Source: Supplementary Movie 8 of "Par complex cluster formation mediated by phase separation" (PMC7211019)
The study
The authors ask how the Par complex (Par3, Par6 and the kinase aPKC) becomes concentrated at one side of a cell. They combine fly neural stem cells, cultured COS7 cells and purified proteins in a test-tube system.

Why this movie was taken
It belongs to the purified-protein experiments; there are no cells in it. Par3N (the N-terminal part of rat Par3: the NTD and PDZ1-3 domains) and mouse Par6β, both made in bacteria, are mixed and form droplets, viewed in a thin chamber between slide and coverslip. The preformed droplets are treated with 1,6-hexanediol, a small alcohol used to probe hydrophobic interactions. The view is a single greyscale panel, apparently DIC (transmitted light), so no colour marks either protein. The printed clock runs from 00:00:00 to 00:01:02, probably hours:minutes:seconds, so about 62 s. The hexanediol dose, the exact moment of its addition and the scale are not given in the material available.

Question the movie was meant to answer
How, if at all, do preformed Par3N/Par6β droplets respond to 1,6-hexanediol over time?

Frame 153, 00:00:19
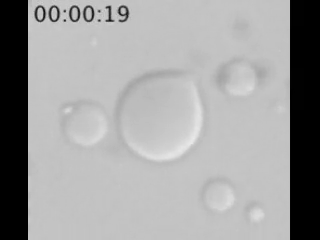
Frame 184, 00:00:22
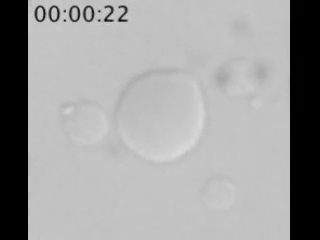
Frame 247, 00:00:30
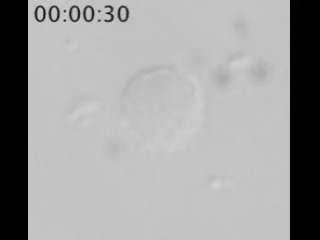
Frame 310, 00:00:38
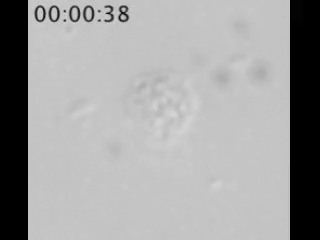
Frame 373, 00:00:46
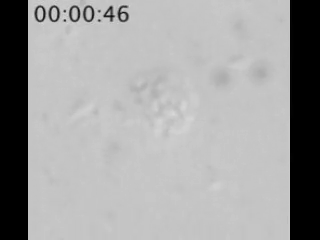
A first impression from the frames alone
A nearly dissolved, smooth condensate abruptly acquires a granular internal structure. Seen: at about 30 s the large condensate is a faint disc with a smooth interior. By 32 s it contains elongated streaks and what may be a rounded contour. By 33–35 s it contains discrete grains whose fine contrast exceeds that of the preceding disc. Structure therefore appears after most contrast has been lost, which simple monotonic dissolution does not predict. Inference: the remaining protein may demix or clump a second time (a hexanediol-resistant, perhaps Par3-rich network), solvent-filled vacuoles may open, or a thin wetting film may rupture on the glass. Growing refractive-index contrast around a pre-existing skeleton is also possible. The streak-to-grain sequence resembles film or network break-up more than random aggregation.

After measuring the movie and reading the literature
Dissolving protein droplet leaves a clumpy residue
In one filmed droplet of polarity proteins treated with a small alcohol, the droplet fades to a smooth ghost and then, within about 3 to 4 seconds, a clumpy residue appears that lasts to the end of the film; its cause is untested.

What cannot be tested comes first: this is one unlabelled DIC movie in one plane, so what the grains are made of, whether they sit on the glass, and what causes them are open.

What is seen holds up. A large Par3N/Par6b droplet (1 of 1) in 10% hexanediol fades to a smooth ghost, and then fine contrast inside rises from about 0.5 to 2.8 over some 3-4 s, above the intact interior (1.1) and far beyond 8 background patches. The pattern is at chance before frame 244 and persists to the end. Reference blobs exclude a focus shift and no frames are repeated.

Residue contrast rises in 3 of 4 droplets; the fourth, partly hidden by dark blobs, shows no rise. The two small ones leave streaks, earlier than the large one, and only the large one becomes a field of grains. Size dependence on three droplets is only a hint.

In the large droplet the texture comes with retraction. A bright line appears inside the upper-left rim, and the rim is drawn in on 9 of 24 rays by frame 260 and 15 of 24 by 285. Inward motion exceeds the background null only at frames 247-259. Onset is earlier at larger radius. Two statements in my first report are withdrawn or weakened: an upper-right starting point was not supported, and the swelling seen in kymographs failed a ray test (7 outward, 7 inward).

My inference, about even odds, is incomplete dissolution of a partly gelled or attached droplet whose resistant skin, film or network draws in and clumps. The paper says such droplets become gel-like, and some protein still pellets at 10% hexanediol. Glass-driven film rupture is a close rival. So is unmasking of existing inclusions: the paper's Fig 3f shows round dots inside untreated Par3N/Par6b droplets in DIC (2 of 2), though not Par3N alone. No such dots are evident in this droplet just before the event. Second demixing is possible but not shown.

The paper pictures the residue in Supp Fig 2d, same droplet, under the words 'rapidly dispersed'. The nearest paper opened, PMC11276000, shows resistant clusters left after partial dissolution. What remains new is the smooth-ghost, retraction, clump sequence in one droplet. Its use is a modest caution: in this field, for the minute filmed, 'dispersed' is incomplete. Two-colour confocal z-series on passivated glass, with fresh and aged droplets, would decide.

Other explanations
1. Film dewetting or rupture on the glass alone, about 20%. For: streaks then grains, fixed position, earlier onset at larger radius. Against: nothing decisive; no axial data.
2. Pre-existing inclusions or skeleton unmasked, or sinking into the thin DIC focal plane, about 14%, raised on re-check. For: Fig 3f DIC shows round dots inside untreated Par3N/Par6b droplets (2 of 2 in the panel), not inside Par3N alone (2 of 2), with no matching bright protein spots. Against: no such dots are evident in this droplet; spots fall to 0/3 before the rise and the later pattern is at chance before frame 244. The counts of 9/15 in the intact droplet look like rim spill and codec blocks but are not proved to be.
3. True second demixing or clumping of remaining protein, perhaps Par3-rich, about 12%. For: new contrast exceeds the intact interior. Against: inward motion accompanies it; composition unknown.
4. Solvent vacuoles opening, about 3%. For: dots in Fig 3f may be protein-poor. Against: irregular, persistent clumps, no growing round holes.
5. Focus shift, splice or codec artefact, about 1%. Against: checks.

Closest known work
Nearest, PMC11276000 (passages opened): salt dissolves the fluid shell of aged protein/nucleic-acid condensates while irregular RNA clusters persist; fresh ones dissolve fully. Same: partial dissolution leaves resistant irregular clusters. Differs: salt, RNA clusters already visible before. Left as new: the order smooth ghost, rim retraction, then clumps, in hexanediol, in one protein-only droplet.
PMC11288893 (passages opened): aged FUS droplets have a solid crust that collapses when the interior is aspirated. Differs: mechanical, much older droplets.
PMC12084347 (passages opened): hexanediol reduces FUS droplets with dose, in DIC; no late residue in the passages read.
PMC13261584 (passages opened): hexanediol reduces AtGRP2 droplets; no residue in the passages read.
PMC11163288 (abstract opening only): condensate interfaces speed aggregate coarsening.
PMC7211019 itself pictures the residue.

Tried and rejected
Focus change (blobs constant); duplicate frames; same pattern already present (chance correlation before frame 244; spots 0/3). Failed or came out against me: optical-mass integration (angle-dependent); texture segmentation (breaks up in the ghost stage); ray test of swelling (7 outward, 7 inward); upper-right origin (rho -0.12 with x); flow after frame 259 (within or near the null); first left-droplet mask (contaminated). In a check the longer intervals 285-300 and 300-356 also gave -0.26 and -0.44, so those unnormalised flow values are not evidence on their own. Residue in every droplet: not shown, 3 of 4.

